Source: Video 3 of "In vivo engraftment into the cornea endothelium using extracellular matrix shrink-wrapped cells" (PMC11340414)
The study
The authors culture corneal endothelial cells on 200 µm squares of thin extracellular matrix (laminin and collagen IV) printed on a heat-sensitive polymer. Cooling dissolves the polymer and the square contracts with its cells into a small injectable cluster, a "shrink-wrapped µMonolayer". They test how such clusters behave when delivered onto existing corneal endothelium, compared with single cells.

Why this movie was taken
It is the live in vitro test, because time-lapse confocal imaging was not feasible in an animal. Bovine clusters were injected through a 30 G needle onto an engineered low-density bovine monolayer on a collagen I film, and left about 30 min at 37 °C to settle. Green: injected cells (CellTracker Green). Red: cells of the existing monolayer (CellTracker Orange). Purple: the patterned matrix. Single panel, a 3D rendering of confocal z-stacks seen from the side; Video 2 is the top-down view. One z-stack per hour; the printed clock runs from 0 to about 46 h. Scale bar 30 µm.

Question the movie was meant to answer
What happens over about two days to the injected cells, their matrix and the monolayer beneath, in shape and in height relative to each other?

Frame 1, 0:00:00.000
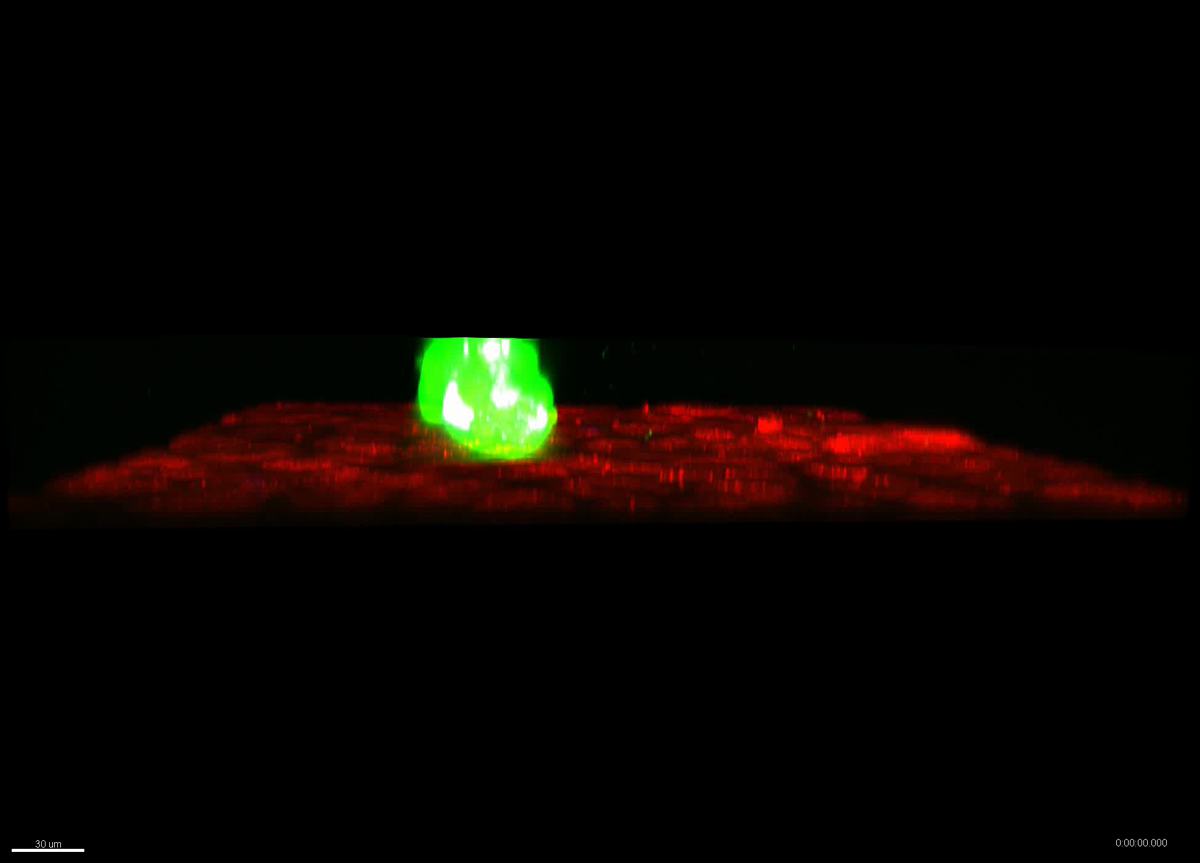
The corneal endothelium is a single sheet of cells on Descemet's membrane. Its junctions limit leakage into the stroma while its ion pumps draw fluid back out, keeping the cornea clear. Human endothelial cells hardly divide in vivo, so neighbours cover losses by enlarging and spreading, and density falls. The engineered bovine sheet models that depleted state. The experiment asks whether added cells can join a sheet that already covers its substrate, where existing junctions and occupied matrix should leave few footholds. The cluster brings its own laminin and collagen IV, and probably keeps some of its cell–cell and cell–matrix adhesions, which enzymatically detached single cells would largely lose.

At this point, after about 30 minutes of settling, the injected cells are still a compact, rounded aggregate. It is roughly 55 µm wide and tall enough to be cut off by the top of the imaged volume, so its full height is unknown. Saturated patches within it probably mark folded matrix overlapping CellTracker Green. The host cells, carrying CellTracker Orange, form a broad, flat layer with no obvious opening around the cluster. The cluster's curved underside meets this layer without visibly spreading. It appears to rest on the sheet, but contact alone does not show firm adhesion or integration.

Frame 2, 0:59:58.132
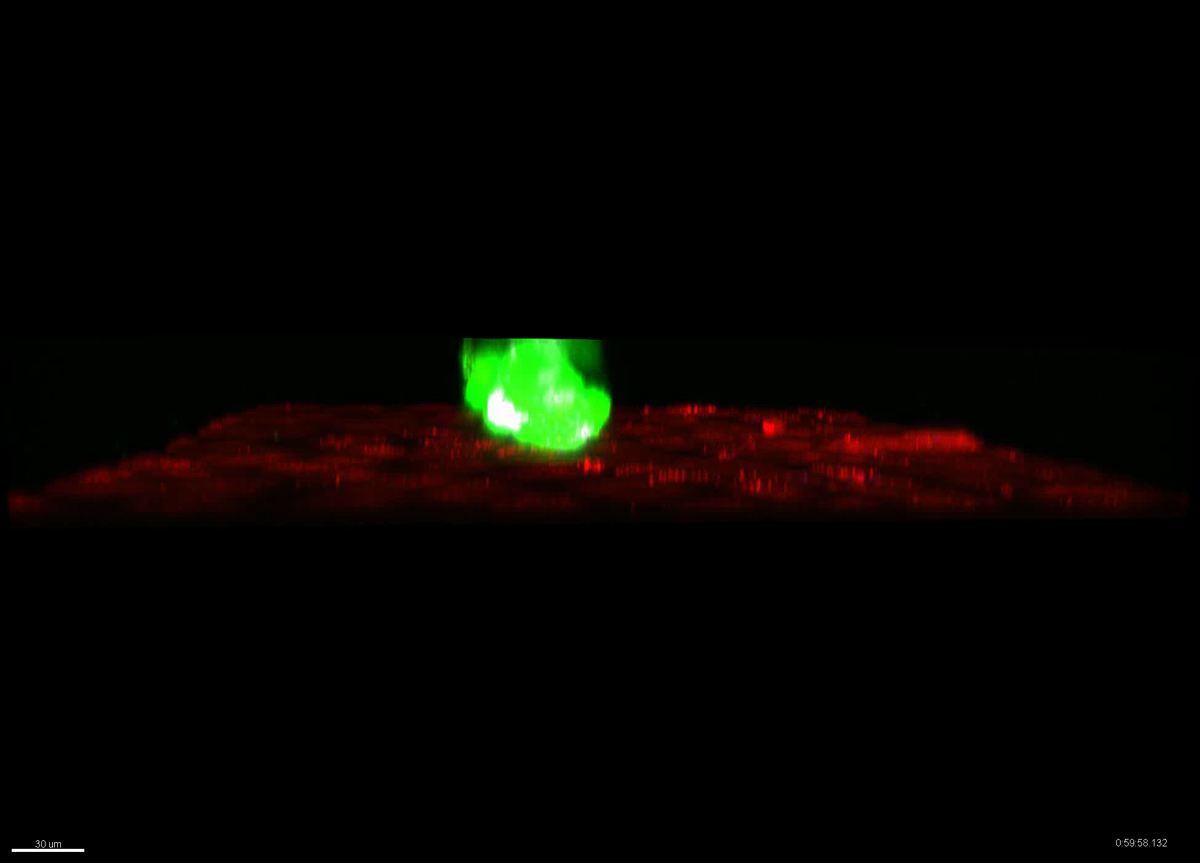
The cluster is not yet firmly anchored. Over this first hour it shifted by roughly 20 µm along the host sheet, while recognisable host cells stayed in place, so the cluster moved relative to the sheet rather than the whole field drifting. Its two brightest patches, probably folded matrix, travelled together and kept much the same spacing, which suggests that it mostly slid as a unit instead of rolling. Weak, replaceable contacts with the host cells' apical surface, nudged by medium movement, could explain this. Active crawling could also cover this distance in an hour, but no flattened leading edge is visible.

The injected cells remain piled up, still reaching the top of the imaged volume, though the outline is now more lobed, with a cell or group of cells bulging from one flank. This may be early loosening of the contracted aggregate, or simply a different side in view. The host sheet shows no clear opening; its general dimming is not evidence of cell loss.

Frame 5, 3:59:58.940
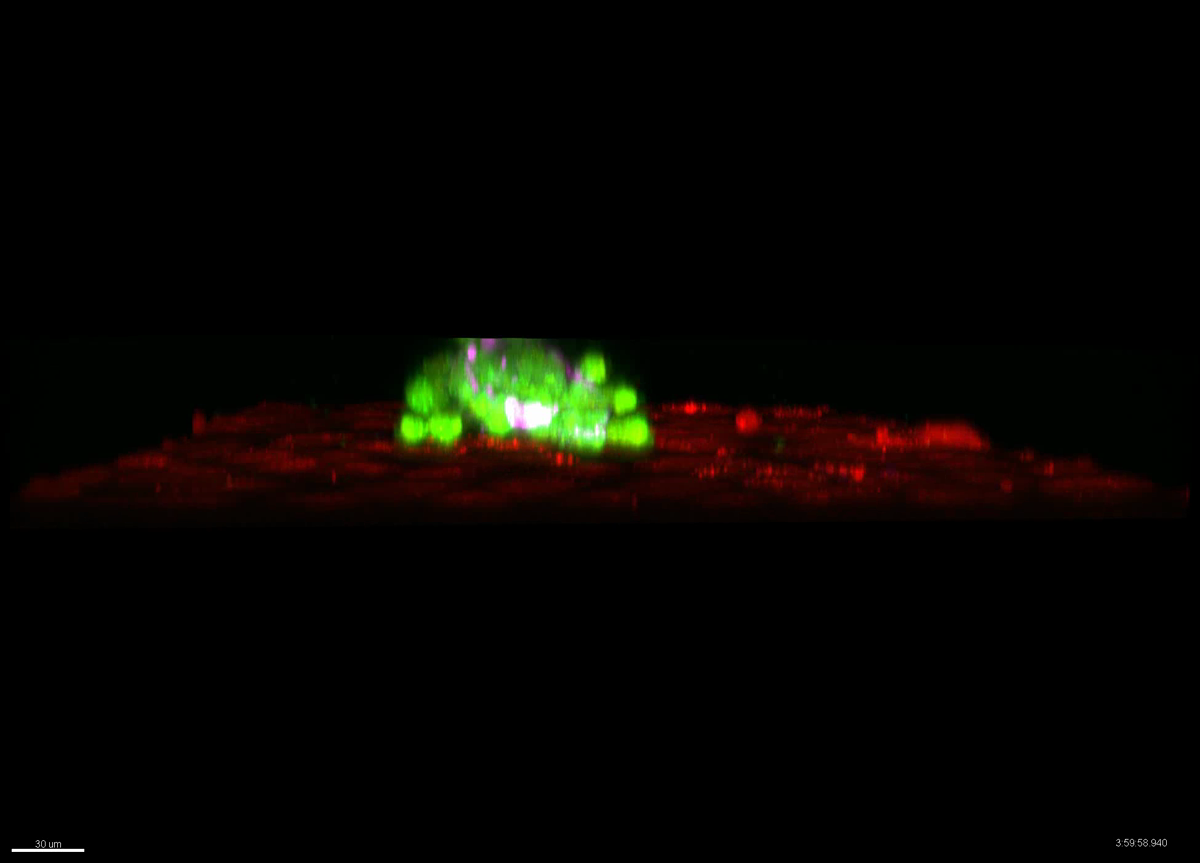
The cluster is loosening outward, but its hold on the host sheet is not yet shown. It widens faster each hour, from about 60 to just over 100 µm. Round cells roughly 10–15 µm across now sit separately along both flanks, several low beside the sheet. Against host landmarks, the bright matrix patch slid roughly 8 µm an hour for two hours, then came back about 5 µm in the last hour as the base broadened. That reversal fits a pile rearranging over weak, replaceable contacts better than one that has gripped the host.

The outer cells are probably trading cell–cell contacts for the host surface, though passive tumbling off the pile is possible because they are still round rather than spread. CellTracker Green, saturated until now, falls throughout the cluster while the host signal holds steady. It is probably fading dye or a change in that channel alone; it helps resolve single cells but does not explain the wider footprint. It also reveals labelled matrix as strands within the core, still high above the sheet. The core still reaches the top of the volume, and the host layer shows no opening, so integration is not evident.

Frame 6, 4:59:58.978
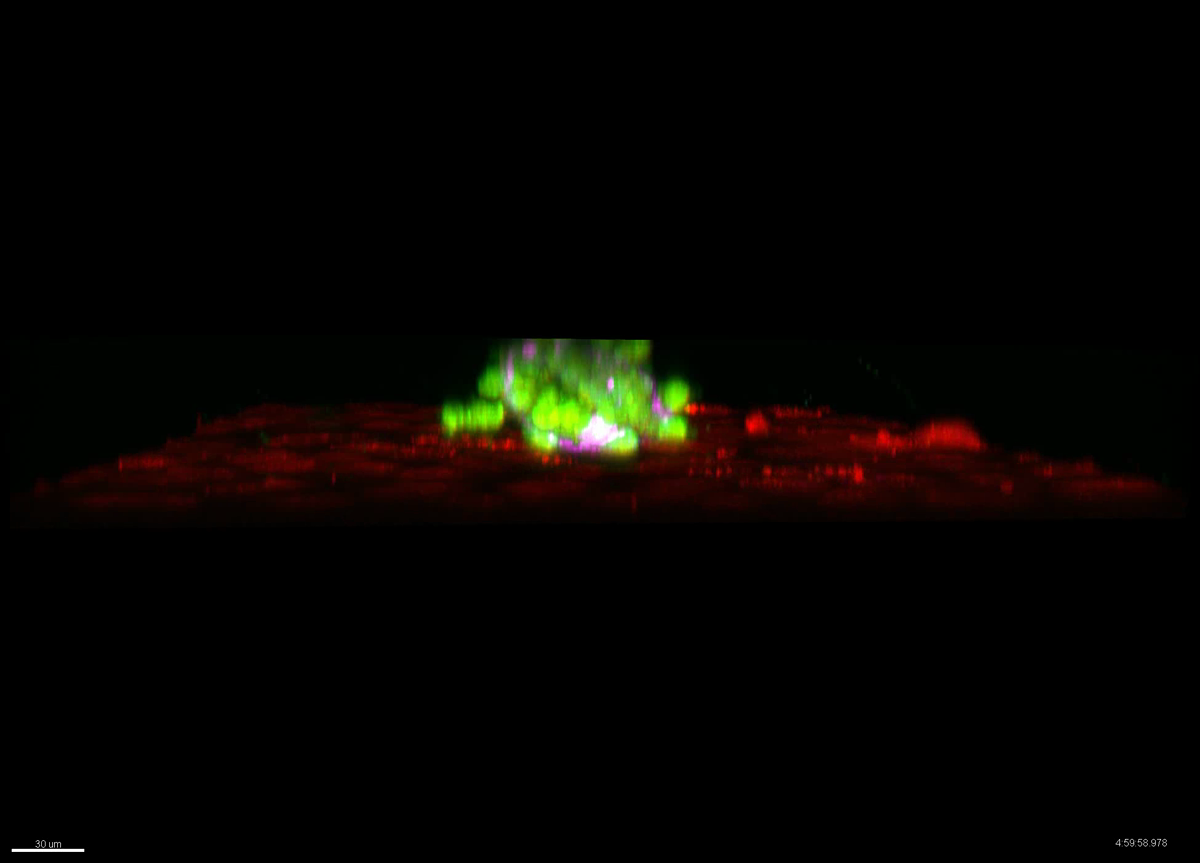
The cluster still has no lasting hold on the host sheet. Over this hour its outer margins moved roughly 15–20 µm while host landmarks stayed nearly in place, reversing the direction in which its matrix had just shifted. The low pair of round cells on the trailing flank appears to have travelled with the cluster, suggesting that these cells still hold their neighbours more strongly than the host.

The bright matrix patch moved farther, about 25–30 µm, and now lies at the cluster's underside. The cluster therefore probably rolled or rearranged internally as well as sliding. Part of the patch's lower position is a shift of about 12 µm toward the viewer, so it may have dropped less than it seems. If it now faces the sheet, its laminin and collagen IV could offer integrin-binding sites there, but no anchoring is shown.

The footprint stays near 105 µm, the outer cells remain round, and the core still reaches the top of the volume. Spreading has paused, and no host opening is evident.

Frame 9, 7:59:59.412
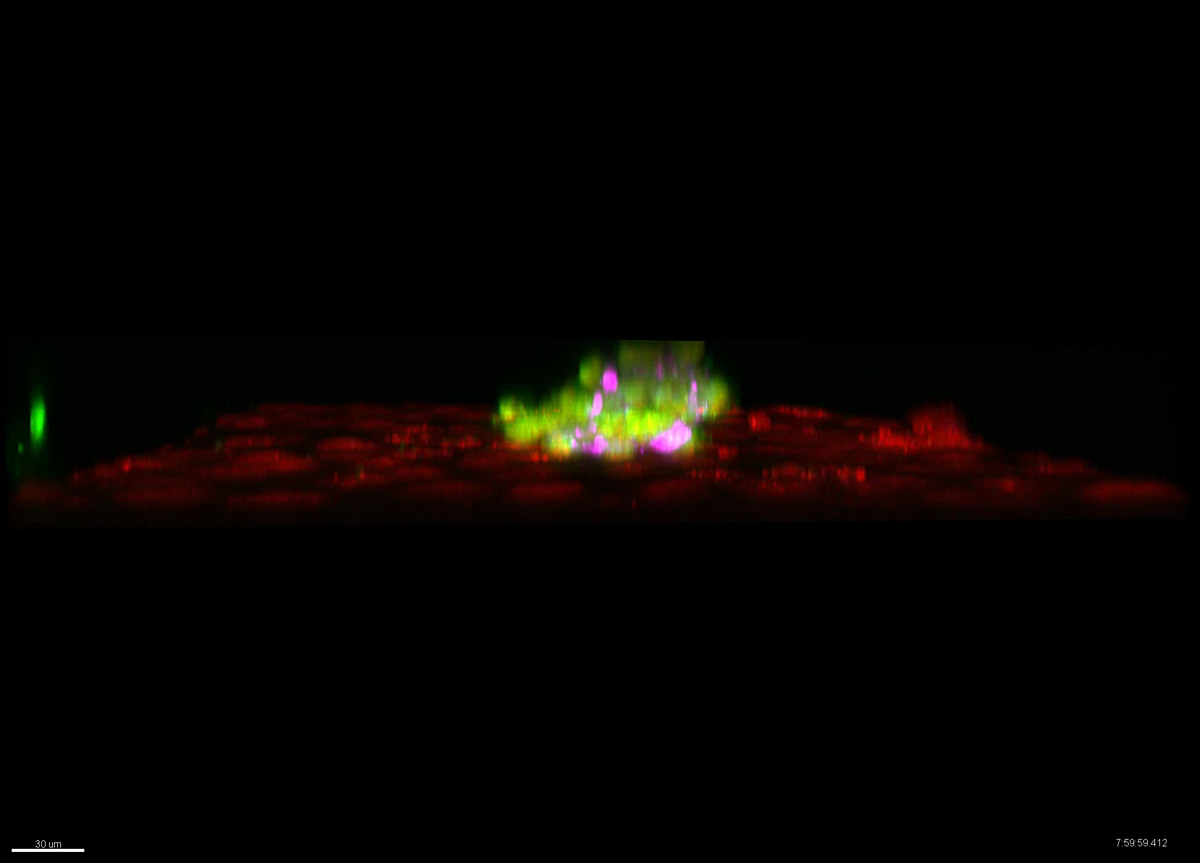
The cluster is slowing on the host sheet and beginning to slump, though it is not shown to be integrated. Against nearly fixed host landmarks, and counting its movement toward the viewer, the bright matrix patch travelled about 23 µm in the first hour, then roughly 9 and 5 µm. This fits accumulating adhesion, perhaps through the low-lying matrix, but weaker medium movement could also explain it. At 8 h a small CellTracker Green body about 5 µm wide hangs above the sheet at the field edge, so some injected material is still loose.

The protruding low cells on the trailing flank were drawn in during the first hour, trimming the footprint to about 100 µm, so cohesion probably still outweighs spreading. Mainly in the last hour, that flank settled into a slope, and the part reaching the top of the volume narrowed from about 55 to 35 µm. Cells are probably rearranging downward, though tilting could contribute.

CellTracker Orange signal rises in the injected cells while the host's does not, so a general change in signal balance does not explain it. Because it rises across the whole cluster, dye pickup or a changing CellTracker Green signal is likelier than host cells mixing in. Away from the cluster, a host cell rounded up into a dome by 7 h and then became irregular, possibly division or shedding.

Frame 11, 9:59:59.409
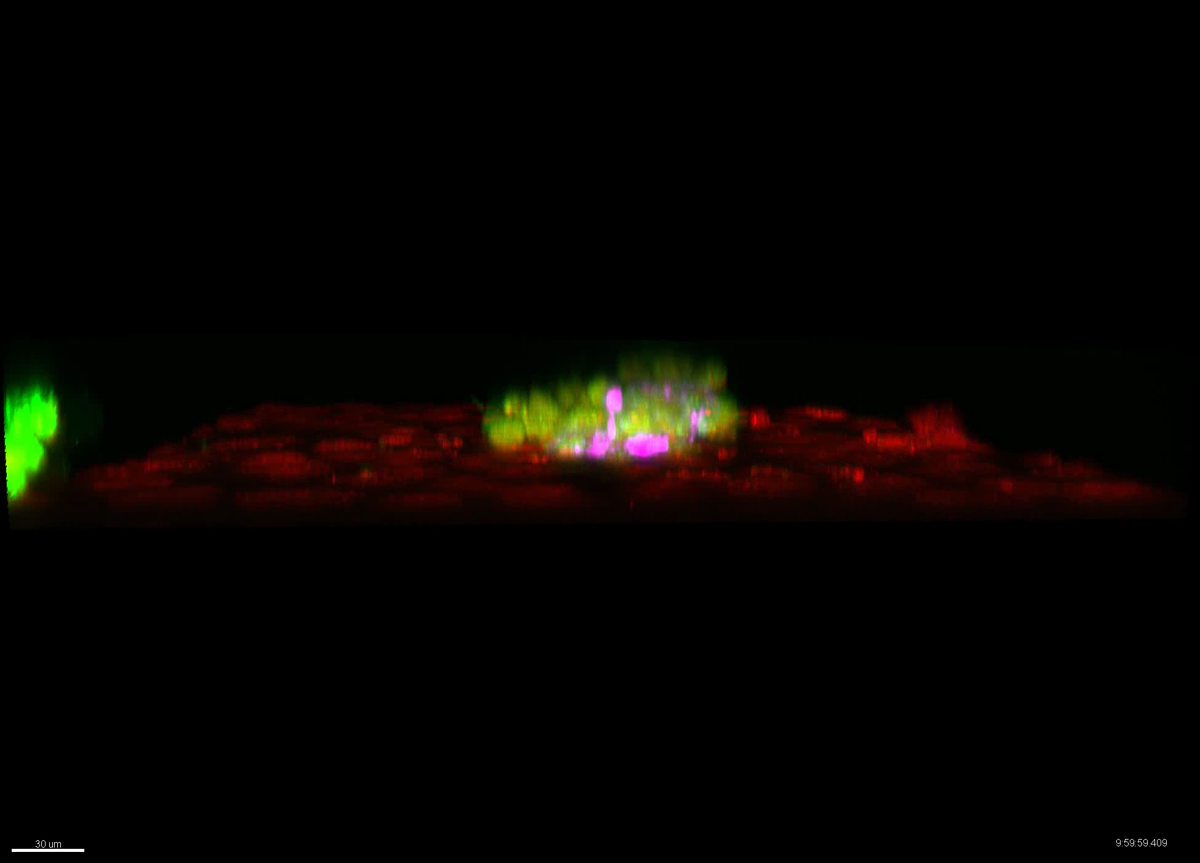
The cluster is now flattening onto the host sheet, more convincingly than at eight hours. Its summit, always cut off before, has dropped within the imaged volume to roughly 30 µm above the sheet, while its footprint widened from about 100 to 108 µm, mostly in the second hour and on both flanks. Widening on both sides fits slumping and early spreading better than sliding, though the cells still look round.

The matrix is rearranging differently. The upper piece sank about 6–7 µm and the large basal patch moved roughly 10 µm toward a smaller one that stayed nearly fixed against the host. Cells may be pulling the matrix together through integrins as they move outward, although rotation could also shorten that spacing. Unequal movement argues against the whole cluster sliding.

The small loose body is gone, and a bright CellTracker Green mass, absent an hour earlier, occupies the field edge, probably another injected cluster still loose on the sheet. It is brighter than the central cells and carries little Orange. The dimmer Green of the central cells therefore probably reflects fading with repeated imaging; why their Orange has risen stays open. No clear host opening is visible.

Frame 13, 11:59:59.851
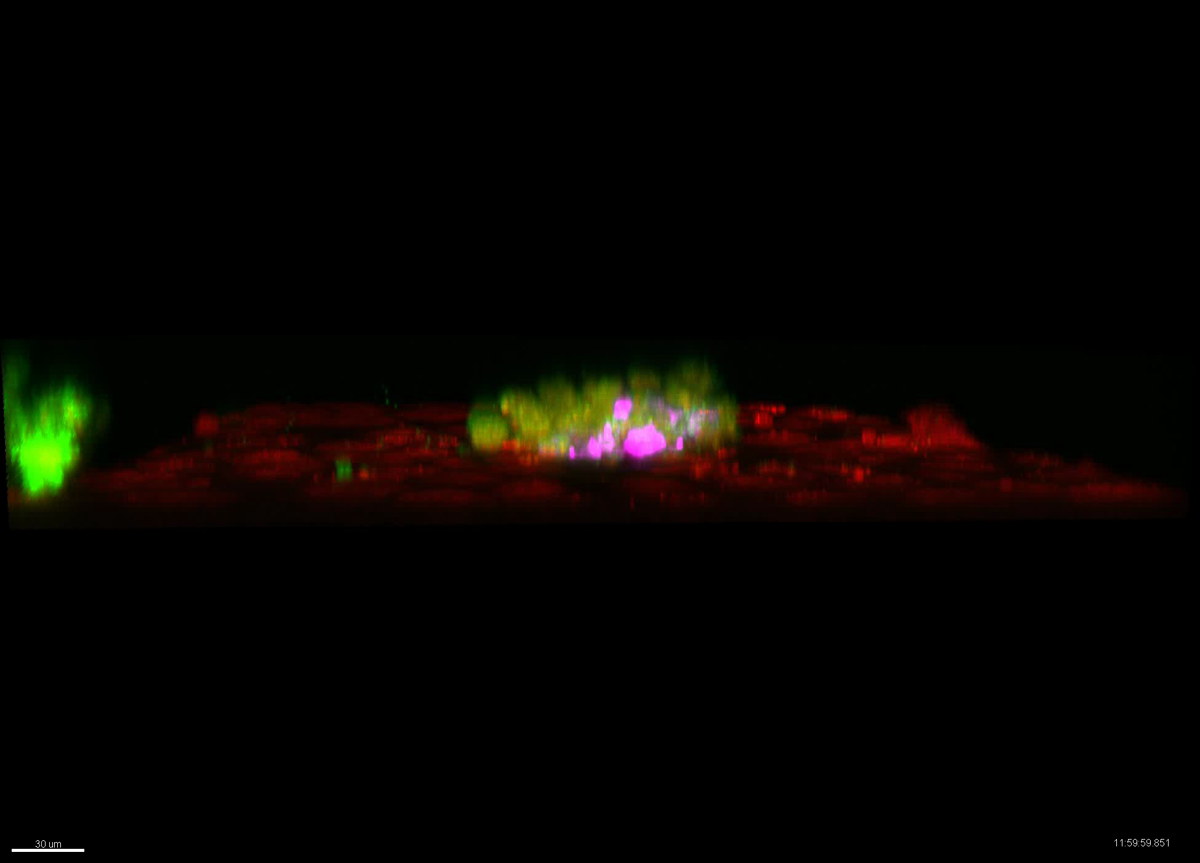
The cluster is probably holding its place while it slumps. Its footprint grows by about 5 µm, but only on one flank, where a round cell about 15 µm across now protrudes; the other flank and the small basal matrix piece barely move against the host. The field-edge cluster meanwhile advances roughly 7–9 µm into view, so the surroundings are not simply calm. That favours adhesion over weaker medium movement for the central cluster, although the two may differ in mobility.

The matrix is compacting. In the second hour the upper piece sinks about 4–5 µm, the strand linking it to the base is no longer distinct, and the large basal patch becomes rounder and thicker. Cells pulling through integrins could do this, as could partial rotation. The summit falls only a few micrometres.

No injected cell has flattened into the sheet. A small round host body, about 7 µm across, comes in from beyond the field edge with the flatter host cell it sits on. It may be a shed cell or fragment, but it was not seen forming. The host shows no clear opening.

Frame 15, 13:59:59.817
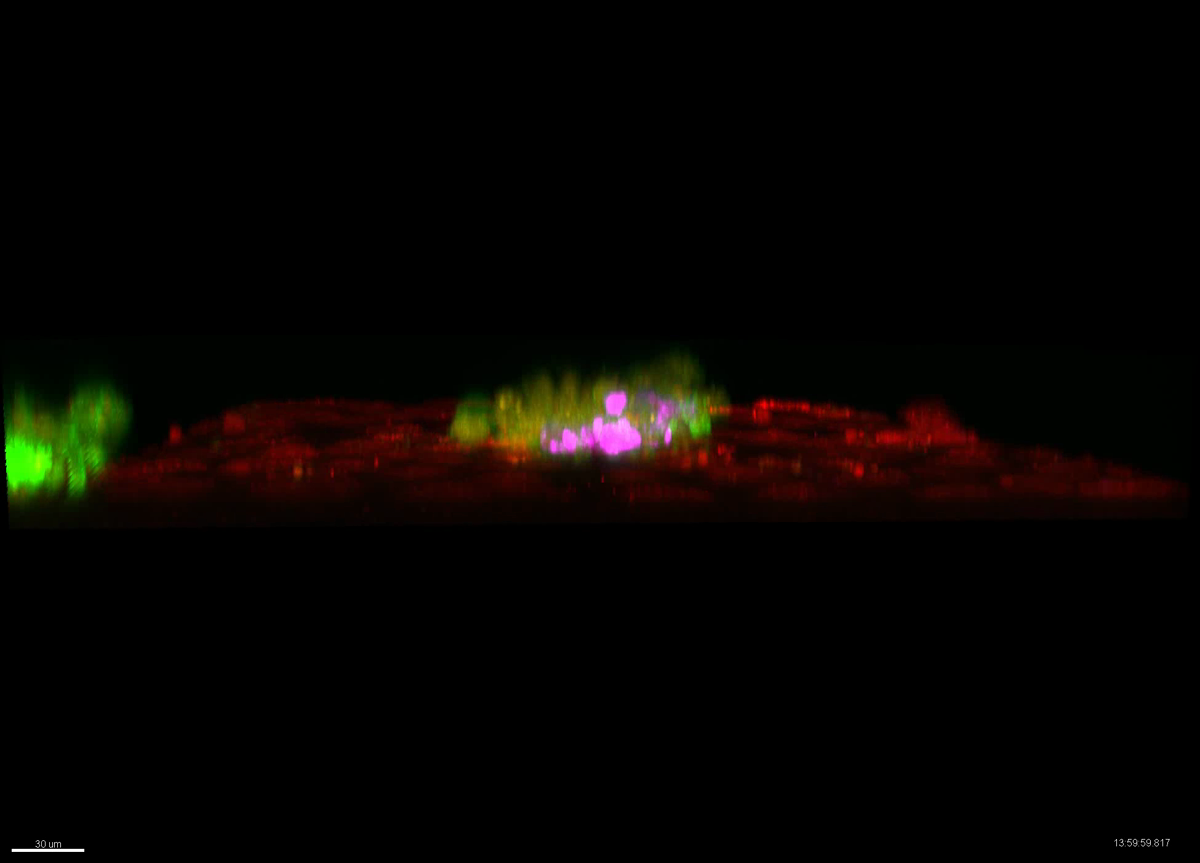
The cluster has paused its flattening and is rearranging at its base, so the last note's "holding its place" was too strong. In the first hour the basal matrix moved about 8 µm along the nearly fixed host sheet, while the cluster outline shifted only 3–4 µm and the upper matrix piece barely moved. In the second hour most of the remaining shift matches a small drift of the host. Unequal movement with height suggests either cells dragging matrix along the underside through integrins, or partial rolling over weak contacts. It argues against simple sliding.

The footprint stays near 115 µm, the summit and upper matrix do not sink further, and the outer cells remain rounded and raised.

The field-edge cluster is also reshaping: a tall lobe advances about 10 µm while its brightest mass shifts outward. The small round host body moves about 10 µm with the cell beneath it. A second one appears at the field edge, some 25 µm from the first, so it more likely came in from outside the volume than budded off by division. No host opening is evident.

